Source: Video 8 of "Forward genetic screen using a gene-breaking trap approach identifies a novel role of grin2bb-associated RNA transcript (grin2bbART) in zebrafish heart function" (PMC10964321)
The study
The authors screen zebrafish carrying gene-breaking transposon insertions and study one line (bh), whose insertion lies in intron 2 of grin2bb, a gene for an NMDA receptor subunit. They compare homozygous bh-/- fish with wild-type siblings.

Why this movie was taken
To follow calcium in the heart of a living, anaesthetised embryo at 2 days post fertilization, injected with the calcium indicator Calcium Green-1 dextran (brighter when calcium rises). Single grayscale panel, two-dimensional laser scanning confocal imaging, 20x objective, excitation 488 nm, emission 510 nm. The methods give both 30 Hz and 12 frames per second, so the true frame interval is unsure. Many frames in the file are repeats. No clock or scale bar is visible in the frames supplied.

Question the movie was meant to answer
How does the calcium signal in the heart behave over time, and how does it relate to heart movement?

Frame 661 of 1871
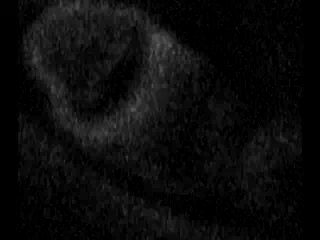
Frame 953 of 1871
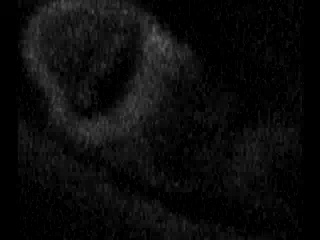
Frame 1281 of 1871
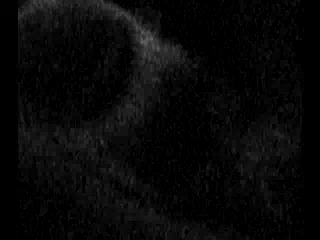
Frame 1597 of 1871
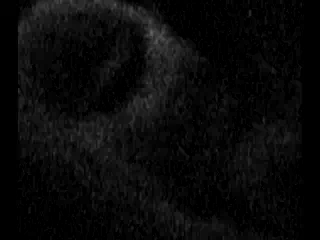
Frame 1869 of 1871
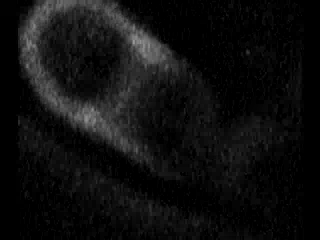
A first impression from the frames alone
Complete cardiac standstill with calcium low, ended by a full-strength beat. Seen: regular bands in the kymograph stop near frame 1205 and return near 1589, about 17 ordinary cycles later. At frames 1228-1548 the chamber stays wide and its wall carries low Calcium Green-1 signal with no transients. The next beat is as bright and as compact as earlier ones. Known: contraction needs a calcium transient triggered by excitation. Inference: triggering failed, while calcium entry, clearance and myofilaments stayed competent. Sinus arrest, a vagal reflex, anaesthetic or hypoxia, and the grin2bb insertion all remain possible. One fish of unknown genotype cannot separate them.

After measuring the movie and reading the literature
Mutant fish heart stops, then restarts at once
In one recording, a fish embryo's heart stopped for about 17 heartbeats, showed no detectable calcium pulses while stopped, and restarted with a normal-strength beat; the paper already describes and plots this kind of pause for its mutant line.

What could not be tested comes first. This movie holds one pause in one embryo. Voltage was not recorded, the genotype is not in the file, and no unanaesthetised fish or wild-type calcium movie was available. The cause of the pause is therefore untested here.

The pause itself is real. The last beat peaks near file frame 1206 and the next near 1590, a gap of 383 frames when the usual cycle is 22.4. The chamber stays wide and dim, then brightens and tightens within about two sampled frames. The recording did not freeze: the noise is fresh in every sampled frame, with no repeated pair.

No rhythmic calcium signal was detected during the pause (1.31 times background, against 10.66 when beating). Scaled copies of real beating are found at 5% of normal size but not at 2-3%. In the dim neighbouring chamber the limit is only about 20%, so weak isolated beating there is not excluded. The first beat is brighter than 51 of 54 earlier ones, though brightness mixes calcium with movement.

The best reading is that excitation was not started or did not reach the heart, while the muscle could still respond. This is inferred. It fits the paper's one electrocardiogram of a bh-/- fish with seconds without complexes. Mutation, anaesthetic, low oxygen and a nerve reflex all remain possible triggers; all fish were anaesthetised.

The source paper already reports the core finding. Its text says bh-/- hearts stop for 10 seconds to a minute and that no calcium signal is recorded during pauses. Figure 8G plots a flat stretch and prompt recovery in bh-/-, and none in wild type. Video 9 films the microscope's own trace of this same recording: 24 beat intervals before the pause match in order (r=0.91, against at most 0.36 at wrong alignments). It confirms the pause but is not a repeat; 0 of 5 opened movies give an independent one. Supplementary Tables 1 and 2 do not show this experiment.

One detail was not found stated. After the pause, 16 of 16 intervals are under 20 frames, while any 16 earlier consecutive intervals average 21.4-23.2. However, 3 of 53 earlier intervals were as short as the later average. Figure 8G hints at the same over about three beats. Long pauses in zebrafish heart mutants are known from adult electrocardiograms. With one pause measured, this detail is only a lead, and the score is low.

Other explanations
1. Stalled or duplicated acquisition: ~1%. Noise differs in every kept pause frame, and the microscope's own trace in Video 9 shows the same flat segment.
2. Heart leaving focus: ~1%. The ring, junction and inner structure stay visible.
3. AV block with the other chamber still beating: ~10%. No rhythm there in the pause (1.38x against 11.34x), but only signals above ~20% of normal would be seen, and the chambers are unlabelled.
4. Excitation without a calcium transient (uncoupling or exhausted store): ~5%. A full-strength first beat and the ECG gap in another bh-/- fish speak against it; not excluded without voltage.
The remainder (~8%) is unassigned.
5. What triggered the pause: mutation, tricaine, hypoxia in agarose, or vagal reflex. Untested; this question is separate from rivals 1-4. All fish were in tricaine. The paper's bh-/- versus WT difference makes genotype a likely predisposing factor (~70%), resting on its data, not on this movie.

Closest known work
Nearest: PMC10964321 (source; opened). Same phenomenon, line and dye, stated in text and plotted in Fig. 8G. Nothing in the reader's core finding is left as new; only the faster, steadier cycle after the pause was not found stated there.
PMC7785991 (passages opened): zebrafish MCU mutants with pauses resembling sinus arrest; adult ECG, pauses >1.3 s; no embryo calcium imaging of a pause in the passages read.
PMC9642998 (passages opened): gene-break transposon lines, including dnajb6b, with sinus arrest on adult ECG; different gene and age.
PMC10969970 (passages opened): popdc1 larvae and adult hearts imaged for voltage and calcium; AV block in zebrafish, sinus pauses cited in mice.
PMC11413934 (passages opened): hypoxia-induced arrest in larvae, heart rate back to control by 24 h and function by 72 h, unlike the instant restart here.
PMC2291041 (abstract opening only): MS-222 among influences studied on embryonic ventricle function.

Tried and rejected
Frozen or looped frames: rejected.
Hidden rhythmic transients in the pause, with injected controls: none above ~5% overall.
Neighbouring chamber beating alone: not seen, limit ~20%, so not fully excluded.
Run-down before the pause: quarter means 22.0, 22.2, 22.6, 22.9 frames, slight. The last 10 intervals do run from 16.4 up to 28.8 and end at 24.8, within the earlier range of 13-33.
Video 9 as an independent repeat: rejected, same recording. The automatic peak finder there also picked two false peaks inside the pause (positions 132 and 156, near grid lines) and missed some crowded later peaks, so only intervals before the pause were compared.
Videos 3, 5, 6, 7 as controls: no comparable pause but different assays, so weak.

